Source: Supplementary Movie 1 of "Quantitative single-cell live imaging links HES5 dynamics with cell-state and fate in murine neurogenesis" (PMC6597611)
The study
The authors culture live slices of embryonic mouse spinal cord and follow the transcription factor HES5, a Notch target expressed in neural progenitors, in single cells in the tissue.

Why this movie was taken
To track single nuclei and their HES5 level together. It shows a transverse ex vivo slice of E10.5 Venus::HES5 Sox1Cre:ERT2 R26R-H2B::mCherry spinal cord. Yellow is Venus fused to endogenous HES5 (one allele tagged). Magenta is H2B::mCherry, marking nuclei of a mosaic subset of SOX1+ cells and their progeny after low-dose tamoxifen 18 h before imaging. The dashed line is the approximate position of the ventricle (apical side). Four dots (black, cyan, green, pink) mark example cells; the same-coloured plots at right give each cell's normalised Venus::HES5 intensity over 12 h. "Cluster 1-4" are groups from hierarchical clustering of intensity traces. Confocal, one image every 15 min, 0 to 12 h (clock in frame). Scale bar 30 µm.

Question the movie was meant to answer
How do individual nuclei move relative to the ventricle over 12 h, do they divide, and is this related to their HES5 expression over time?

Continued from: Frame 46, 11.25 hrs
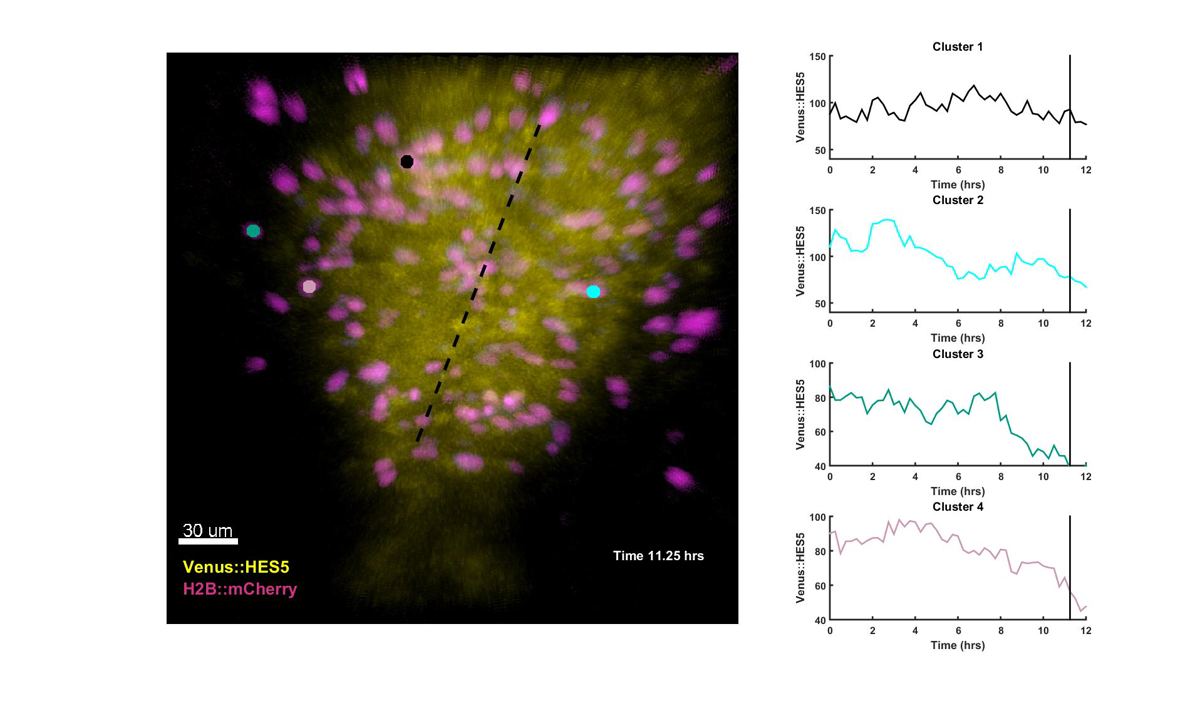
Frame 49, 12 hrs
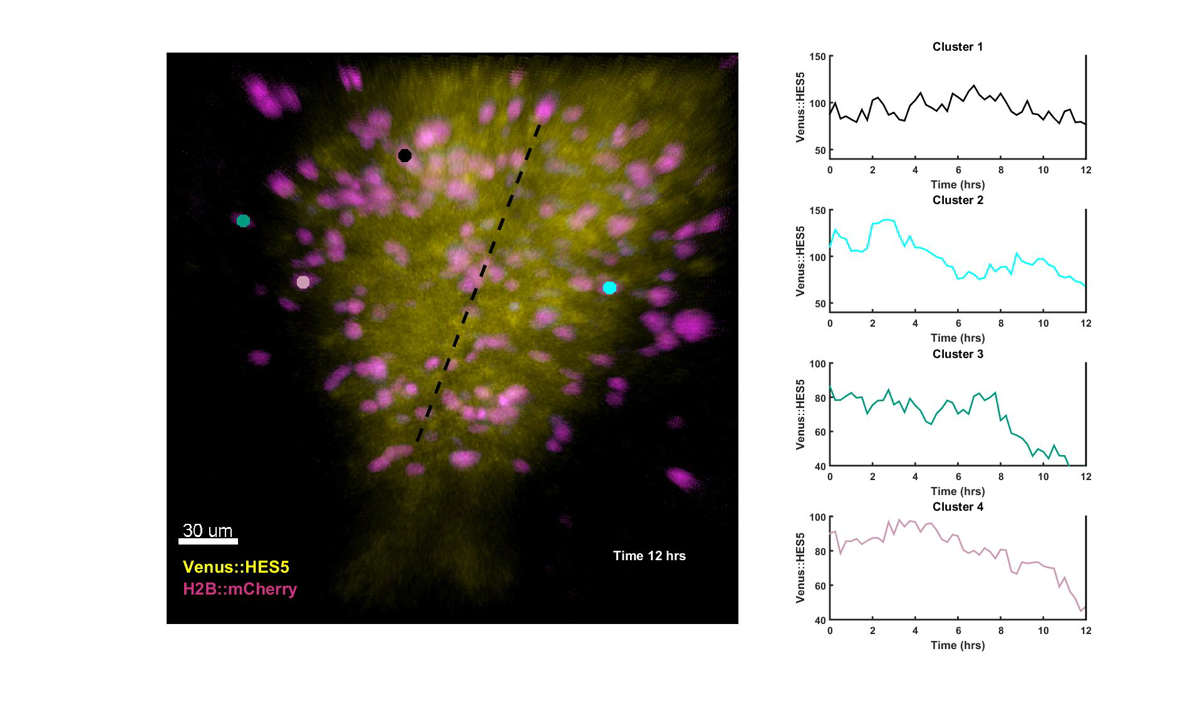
The followed cells end the movie with HES5 falling overall and with three of the four nuclei at or near their most basal positions. The Cluster 4 cell drops from about 57 to 45 by 11.75 h, as fast as a 1.5 h half-life alone would allow, so synthesis probably almost stopped, although the final uptick to 48 hints at residual production. Its nucleus moves only about 4 µm basally. Cluster 3 passes below the plotted floor of 40 and is only back at that floor at 12 h, a negligible recovery, as its nucleus settles another 7 µm basally, strengthening the case for differentiation.

Cluster 2 slips to about 68, now under its earlier trough, as it moves 7 µm basally while outer neighbours shift slightly apically. This makes commitment more plausible but not certain. Cluster 1 eases to about 77, the bottom of its range, and is the exception in depth: at about 57 µm it remains shallower than its 71 µm start.

At the end, deeper basal position goes with lower HES5 across all four. Earlier fluctuations and apical–basal excursions show that this link does not hold step by step and emerges over hours, and no marked division was seen.

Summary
Neural progenitors shuttle their nuclei between the ventricle and deeper positions. Notch input sustains HES5, which represses its own promoter, while rapid turnover lets its level fluctuate within hours. All four followed cells began HES5-positive, about 50–90 µm from the ventricle. The Cluster 1 nucleus dashed apically, reaching about 15 µm by 3 h and 10 µm by 3.25–3.5 h, then returned basally, ending near 57 µm, shallower than its 71 µm start. Its HES5 stayed within about 77–118. The Cluster 2 cell peaked near 140 by 3 h, fell to 75, recovered to 103, then ended near 68. The Cluster 3 nucleus stayed outermost, and its plotted HES5 fell sharply only after 7.75 h, from 83 to about 40 or below. The Cluster 4 cell declined haltingly from about 4 h, reaching 48. These last two cells were probably differentiating.

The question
This movie answers partly. Nuclei moved individually in both directions, and one made a large apical–basal excursion (0, 3, 7.5 and 10 h frames). No division of a marked cell is visible; the Cluster 1 excursion suggests one, but no sister was identified. Unmarked nuclei probably do divide: two thin parallel bodies at 3 h, a pair at the ventricle at 3.25 h and another pair at 5.25 h look like mitoses. Over hours, deeper position went with lower HES5 within each cell, strongly in Clusters 2 and 4 (rank correlations near −0.9), less in Cluster 3 (−0.6) and weakly in Cluster 1 (−0.4), but most 15-minute movements did not predict HES5 changes. Cluster 3 and 4 combined net basal movement with sustained loss, yet Cluster 1 crossed most of the tissue without losing HES5. Venus also fades with depth across the whole slice, so surrounding signal could strengthen the link, and four chosen cells cannot establish causation.

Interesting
First, the Cluster 3 cell's plotted HES5 held for hours at a basal depth, then dropped about as fast as protein decay would allow. A switch-like loss of Notch input could cause this. Confidence is low to moderate: the Venus visible at the rim of this nucleus faded gradually from about 3 h, so the sharp timing rests on the plotted trace. Displayed tissue-wide Venus also dims by nearly 30%, which the normalisation may correct; related work from this group divides by the tissue mean [PMC8144840]. A Notch-activity reporter, a neuronal reporter and a stable fluorescent control could test it.

Second, the Cluster 1 cell's HES5 rises and falls repeatedly, its main peaks about 2–2.5 h apart. Delayed self-repression could generate such oscillations, but this is shorter than the 3–4 h reported for about half of these progenitors [PMC8144840], smaller peaks lie between, and noise is likely, so confidence is low. Faster sampling and statistical tests against noise, with the HES5 binding sites in its promoter mutated, would help.

Third, the Cluster 1 nucleus visited the apical zone without lasting HES5 change. If it divided, HES5 output may persist through mitosis. Confidence is low because the tracker could have switched nuclei. In the study's second movie, a marked cell's division is readable as a dense nucleus on the ventricle and then two nuclei, which this cell does not show. A PCNA cell-cycle reporter, sparser labelling and five-minute imaging could test this.

